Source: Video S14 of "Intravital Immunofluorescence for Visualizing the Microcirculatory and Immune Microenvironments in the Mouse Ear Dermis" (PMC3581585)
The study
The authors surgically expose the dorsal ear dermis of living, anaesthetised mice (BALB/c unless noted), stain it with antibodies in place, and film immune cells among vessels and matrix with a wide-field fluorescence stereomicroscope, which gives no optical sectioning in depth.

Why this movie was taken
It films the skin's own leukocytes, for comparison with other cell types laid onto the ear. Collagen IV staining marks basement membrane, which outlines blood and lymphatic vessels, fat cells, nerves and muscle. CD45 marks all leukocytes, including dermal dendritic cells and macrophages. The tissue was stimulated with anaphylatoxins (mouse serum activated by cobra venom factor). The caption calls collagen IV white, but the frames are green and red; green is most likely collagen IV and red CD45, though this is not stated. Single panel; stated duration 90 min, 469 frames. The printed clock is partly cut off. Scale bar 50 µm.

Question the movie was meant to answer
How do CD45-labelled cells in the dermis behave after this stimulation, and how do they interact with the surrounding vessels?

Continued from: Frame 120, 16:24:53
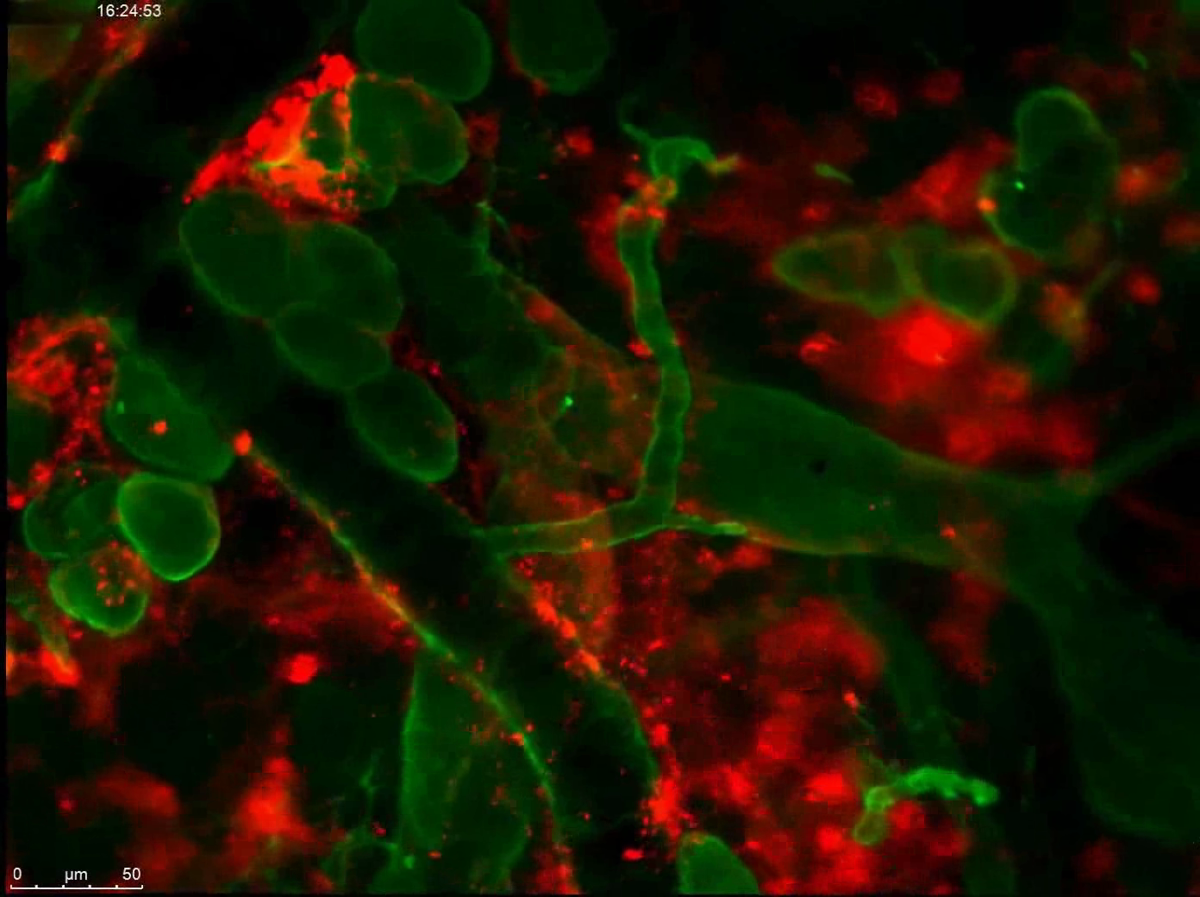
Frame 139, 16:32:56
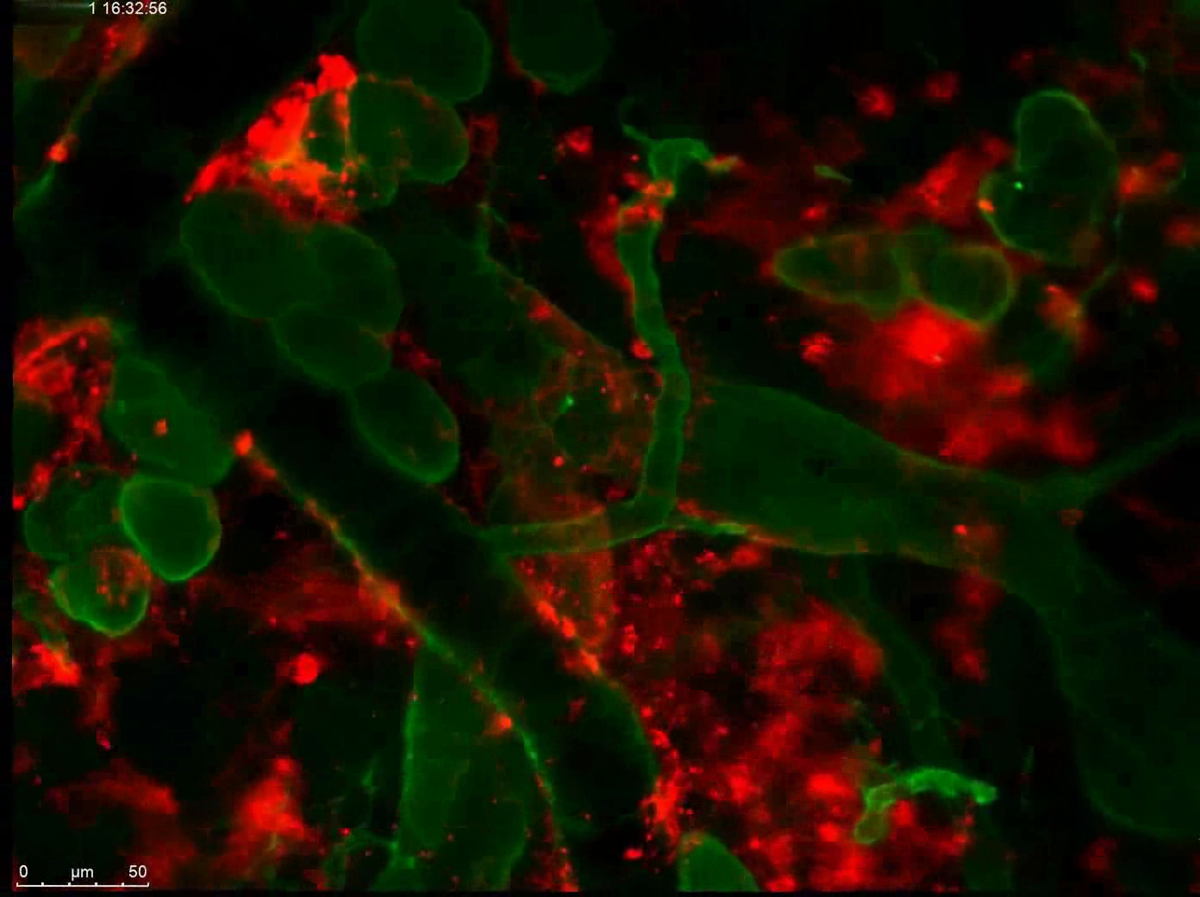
At least two leukocytes are now crawling in different directions, so motility here is not shared drift. One of two small CD45-positive spots over the sleeve starts near the midline and crosses the upper border, covering roughly 30 µm in five to six minutes. Its pace of about 5 µm/min fits amoeboid crawling, and it then blends into the CD45 haze beyond the border.

The arrowed leukocyte crosses the outline of the capillary branch and comes out on its far side, travelling about 33 µm in under eight minutes with a brief pause midway. It entered the capillary's outline from the opposite side, so it most simply passed over or under the vessel; nothing shows it coming out of the blood.

The larger sleeve leukocyte has stopped crawling. It stays within about 6 µm against the hazy CD45 patch by the lower border, so it has probably settled there, at least for now.

Diverging paths argue against one shared attractant gradient. The spot beside the fine collagen IV strands cannot be followed, while the large CD45 masses stay anchored.

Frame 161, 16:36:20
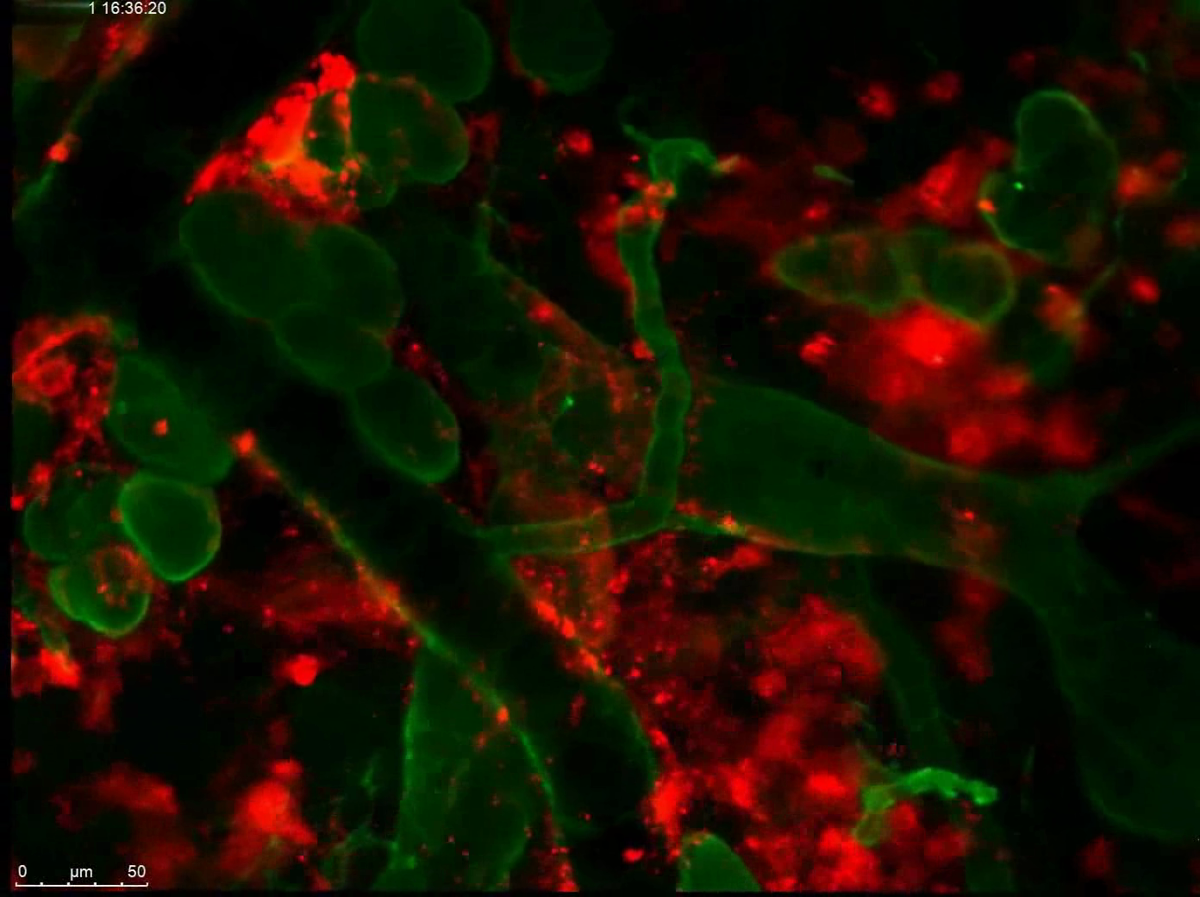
A leukocyte crawls from the matrix up to the sleeve's lower border and onto it. Its CD45 spot approaches from below, merges with a stationary CD45-positive cell just under the border, then apparently re-emerges, overlies the capillary stub and ends just inside the sleeve's outline. From 16:35:45 it covers about 29 µm in 15 images. The clock allows only 35 seconds for this, but motion per image matches earlier intervals, so the clock probably lags. At the usual 25 seconds per image the pace is near 5 µm/min, ordinary amoeboid crawling. The brief merging leaves some doubt that the cell going in is the one coming out.

The CD45-positive cell on the sleeve's lower border nearer the tapering end stays put, then shifts about 6 µm toward the midline over several images and ends looser in outline. Collagen IV landmarks hold still, so this is probably local crawling or a protrusion.

The path across the border could lie over, under or through the basement membrane, so it shows neither adhesion nor entry. The large CD45 masses remain anchored, and no leukocyte visibly crosses a blood-vessel wall.

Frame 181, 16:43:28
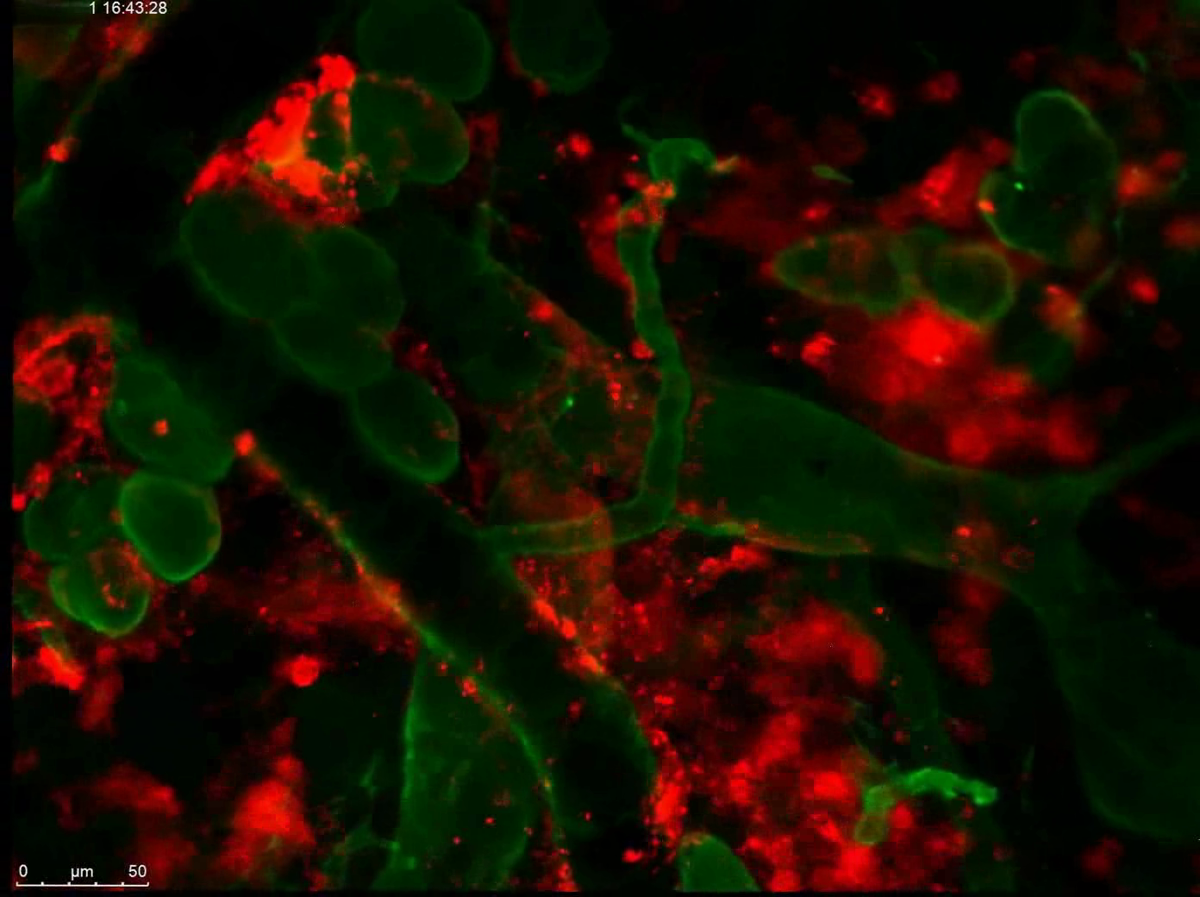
The leukocyte that crossed the sleeve's lower border beside the capillary stub makes a short excursion over the sleeve and returns, so it is probably searching locally. Its compact CD45 spot sits about 9 µm inside the border by 16:37:57, holds there for nearly two minutes, then turns back at about 4-5 µm/min, passing the stub again at 16:42:12. By 16:43:28 the spot is gone from the border while the CD45-positive cluster just below bulges, so it has probably rejoined the cells in the matrix. The return pace fits actin-driven crawling; the first steps inward look faster only because the clock still advances two seconds per image there. Its path could lie above, below or inside the sleeve, so this does not show vessel entry.

The other sleeve cell returns within a few images to its former place and stays, so the earlier burst toward the midline was not sustained migration. In the matrix below, a small CD45-positive cell moves about 20 µm toward the same cluster in three minutes, near 7 µm/min, also an ordinary crawling pace. The large CD45 masses remain anchored.

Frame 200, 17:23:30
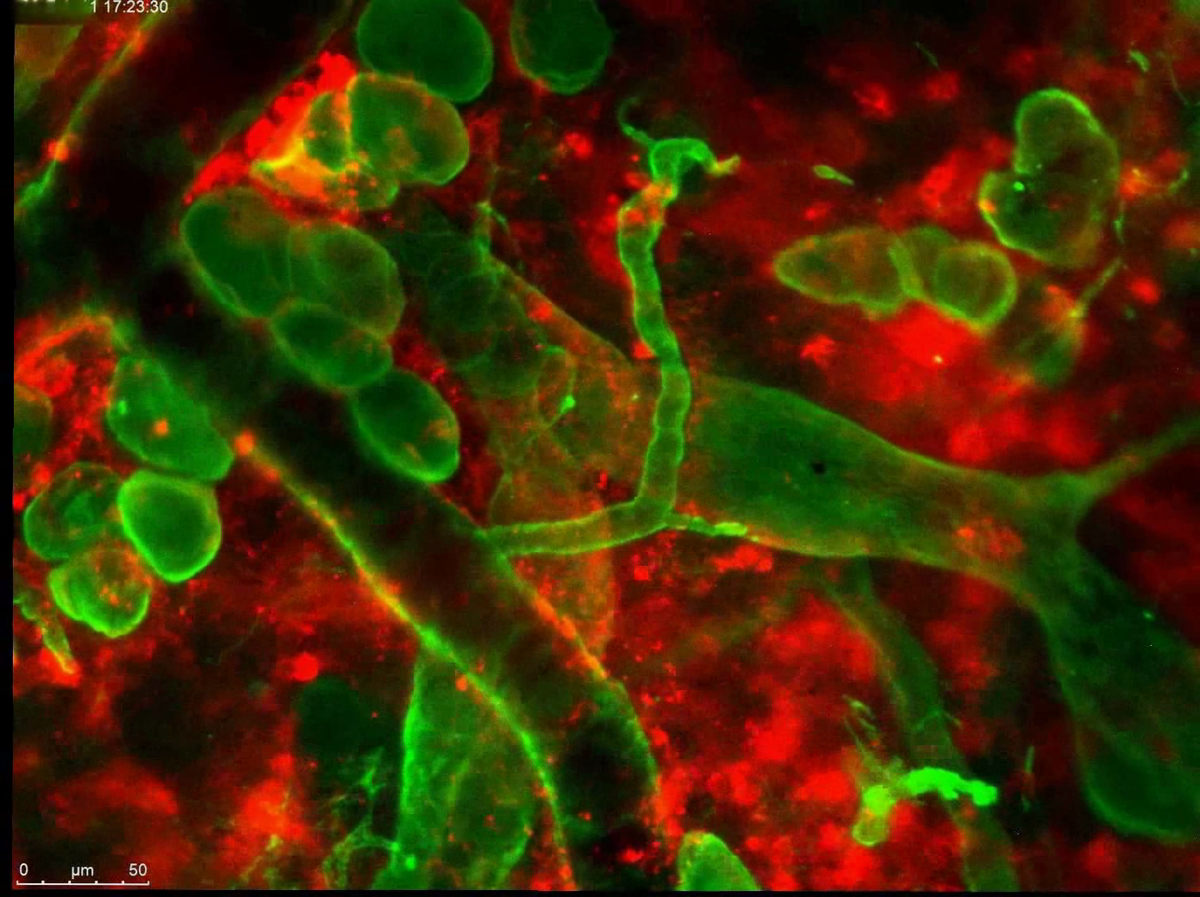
A leukocyte leaves the sleeve's lower border for the matrix. Its CD45 spot stands out on the border near the capillary stub by 17:18:50, holds there for about two minutes, then crawls off about 11 µm to lie beside the CD45-positive cluster below by 17:23:30. It could have come from the sleeve, or from the matrix above or below it.

Many other leukocytes prove long-lived in place. The record skips about 32 minutes, from 16:43:28 to 17:15:52, and the large CD45 masses among the fat cells, a compact spot on the wide vessel's border and another over a fat cell match across it. That supports sessile residents, probably macrophages. The compact spot in the hazy patch near the sleeve's lower border also reappears at the same place, so the leukocyte that stopped crawling there has probably stayed; the ragged signal around it looks fuller but does not travel.

After the gap both collagen IV and CD45 are brighter throughout, most simply from changed exposure, display or staining, so neither new matrix nor recruitment follows. The brighter view shows the faint tube below the sleeve clearly. The wide vessel's lumen stays dark.

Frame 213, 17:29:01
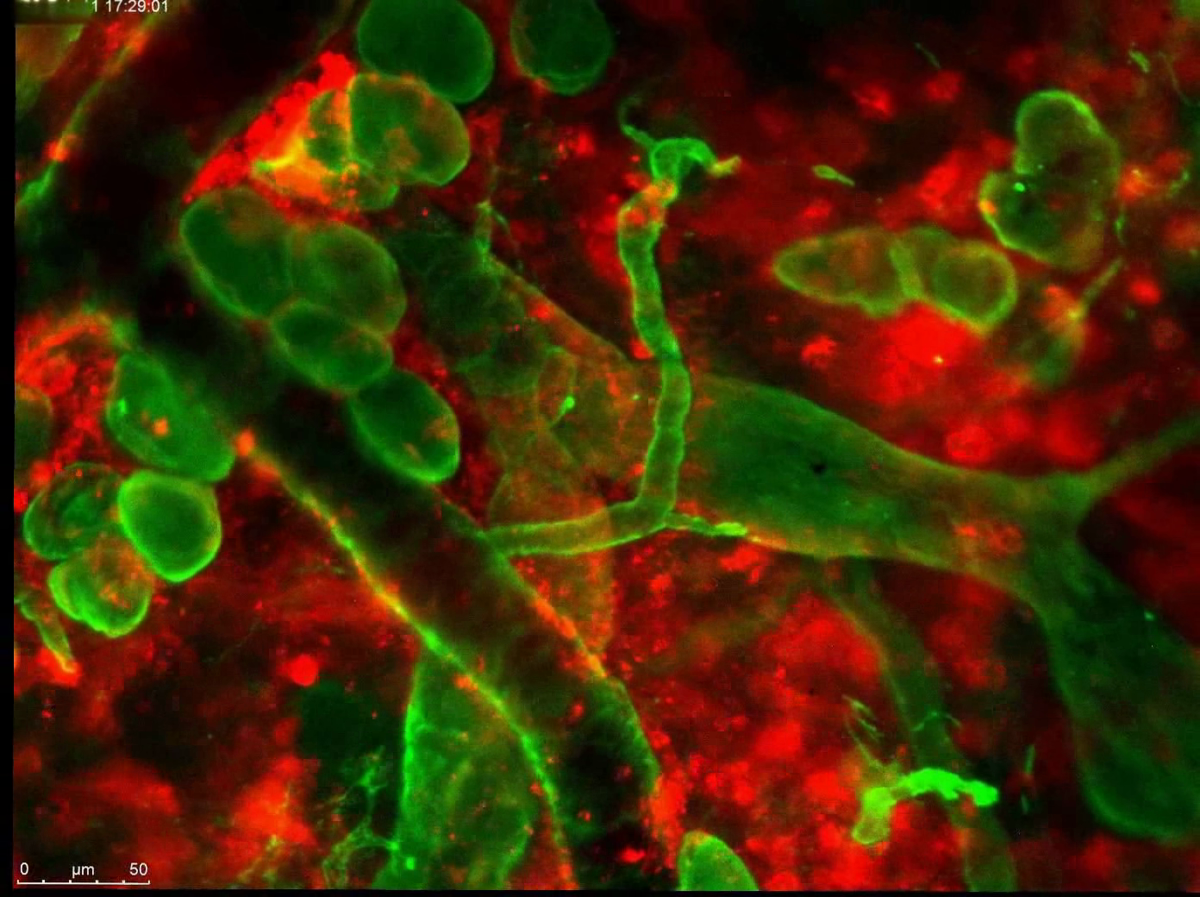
The leukocyte that left the sleeve's border crawls out into the matrix, turns and comes back. It separates from the CD45-positive cluster, is distinct by 17:25:12, and shifts about 8 µm farther from the sleeve in 76 seconds, then about 6 µm toward the wide vessel in the next 51 seconds. It then reverses and heads back toward the cluster, appearing at 17:29:01 as a short streak nearer the sleeve. The pace, 6-8 µm/min, fits amoeboid motility, and a loop that returns to its start suggests local searching rather than departure along a gradient.

Deeper in the matrix, a bright CD45 mass beside the faint tube fades and breaks into small spots over several minutes while the tube holds position. Its cells may be spreading or dispersing, though a focus shift or other cells coming into view could look the same.

The compact spot and ragged patch on the sleeve keep their place. The masses among the fat cells stay anchored, and no leukocyte visibly crosses a wall.

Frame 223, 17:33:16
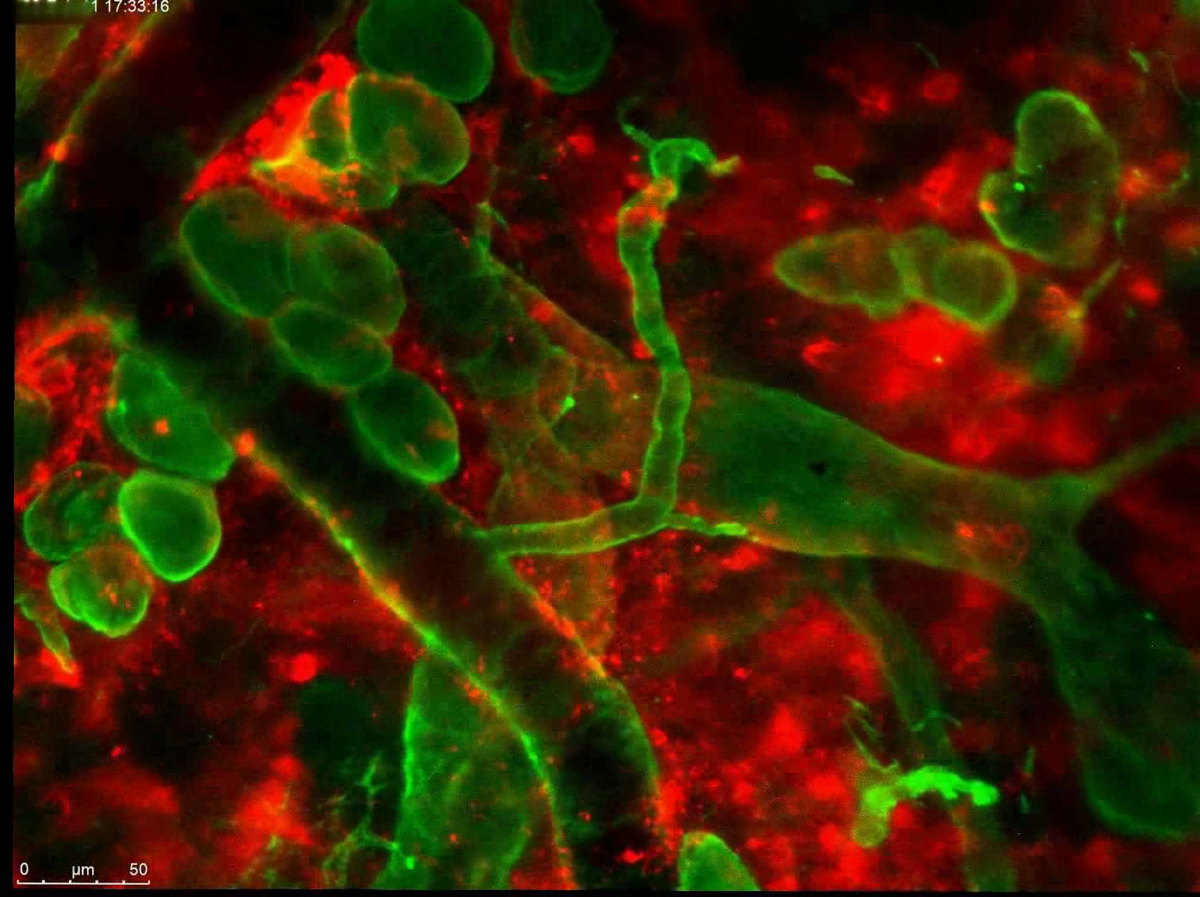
A leukocyte probably crawls from the CD45-positive cluster onto the area over the sleeve, much as another did about an hour earlier. The returning streak-shaped cell first merges with the cluster just below the border by about 17:30. The cluster then bulges toward the border at 17:31:34, and a small CD45-positive spot stands out just inside it, beside the capillary stub, by 17:31:59. It shifts roughly 5 µm farther inward over the next 77 seconds while the stub and border hold still. That pace, near 4 µm/min, fits actin-driven amoeboid crawling. The cell coming out may be the one that had just returned, or a neighbour, since they cannot be told apart within the cluster.

The cell could be moving over, beneath or through the sleeve's basement membrane, so its path does not show vessel entry.

Small round spots in the deeper matrix change position too irregularly to track, and a slightly crisper view at the end may reveal some of them. The ragged sleeve patch and the CD45 masses among the fat cells remain anchored, again consistent with sessile residents alongside a few searching cells.

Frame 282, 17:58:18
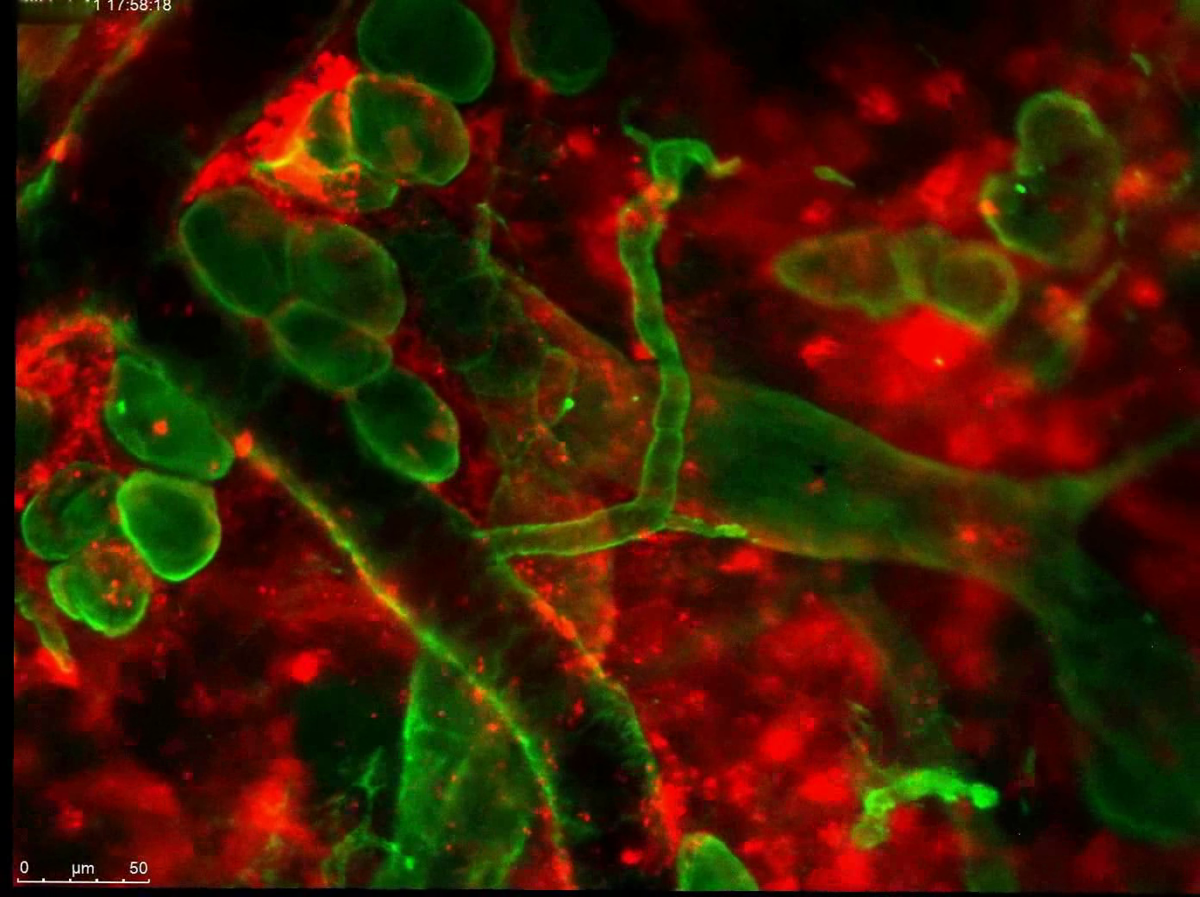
A leukocyte over the broad sleeve appears to search it in a loop, alternately crawling and pausing. If I am following one cell, its CD45 spot leaves the lower border and moves about 27 µm into the upper half by 17:37:30, near 6 µm/min. It slows and turns, then moves about 23 µm back toward the lower border and tapering end by 17:45:59. It stays there for about eight minutes, then shifts about 8 µm toward the midline. A second CD45-positive cell, distinct by 17:45:59, drifts from the upper half toward the midline at 2-3 µm/min, then is lost.

Repeated reversals fit actin-driven local searching better than travel along one gradient. Leukocytes elsewhere meander similarly inside initial lymphatics, but these cells could be crawling above or below the sleeve, and its low CD45 background makes them easier to see there. The ragged patch looks more compact, perhaps through focus; the masses among the fat cells remain anchored. No leukocyte visibly crosses a wall.

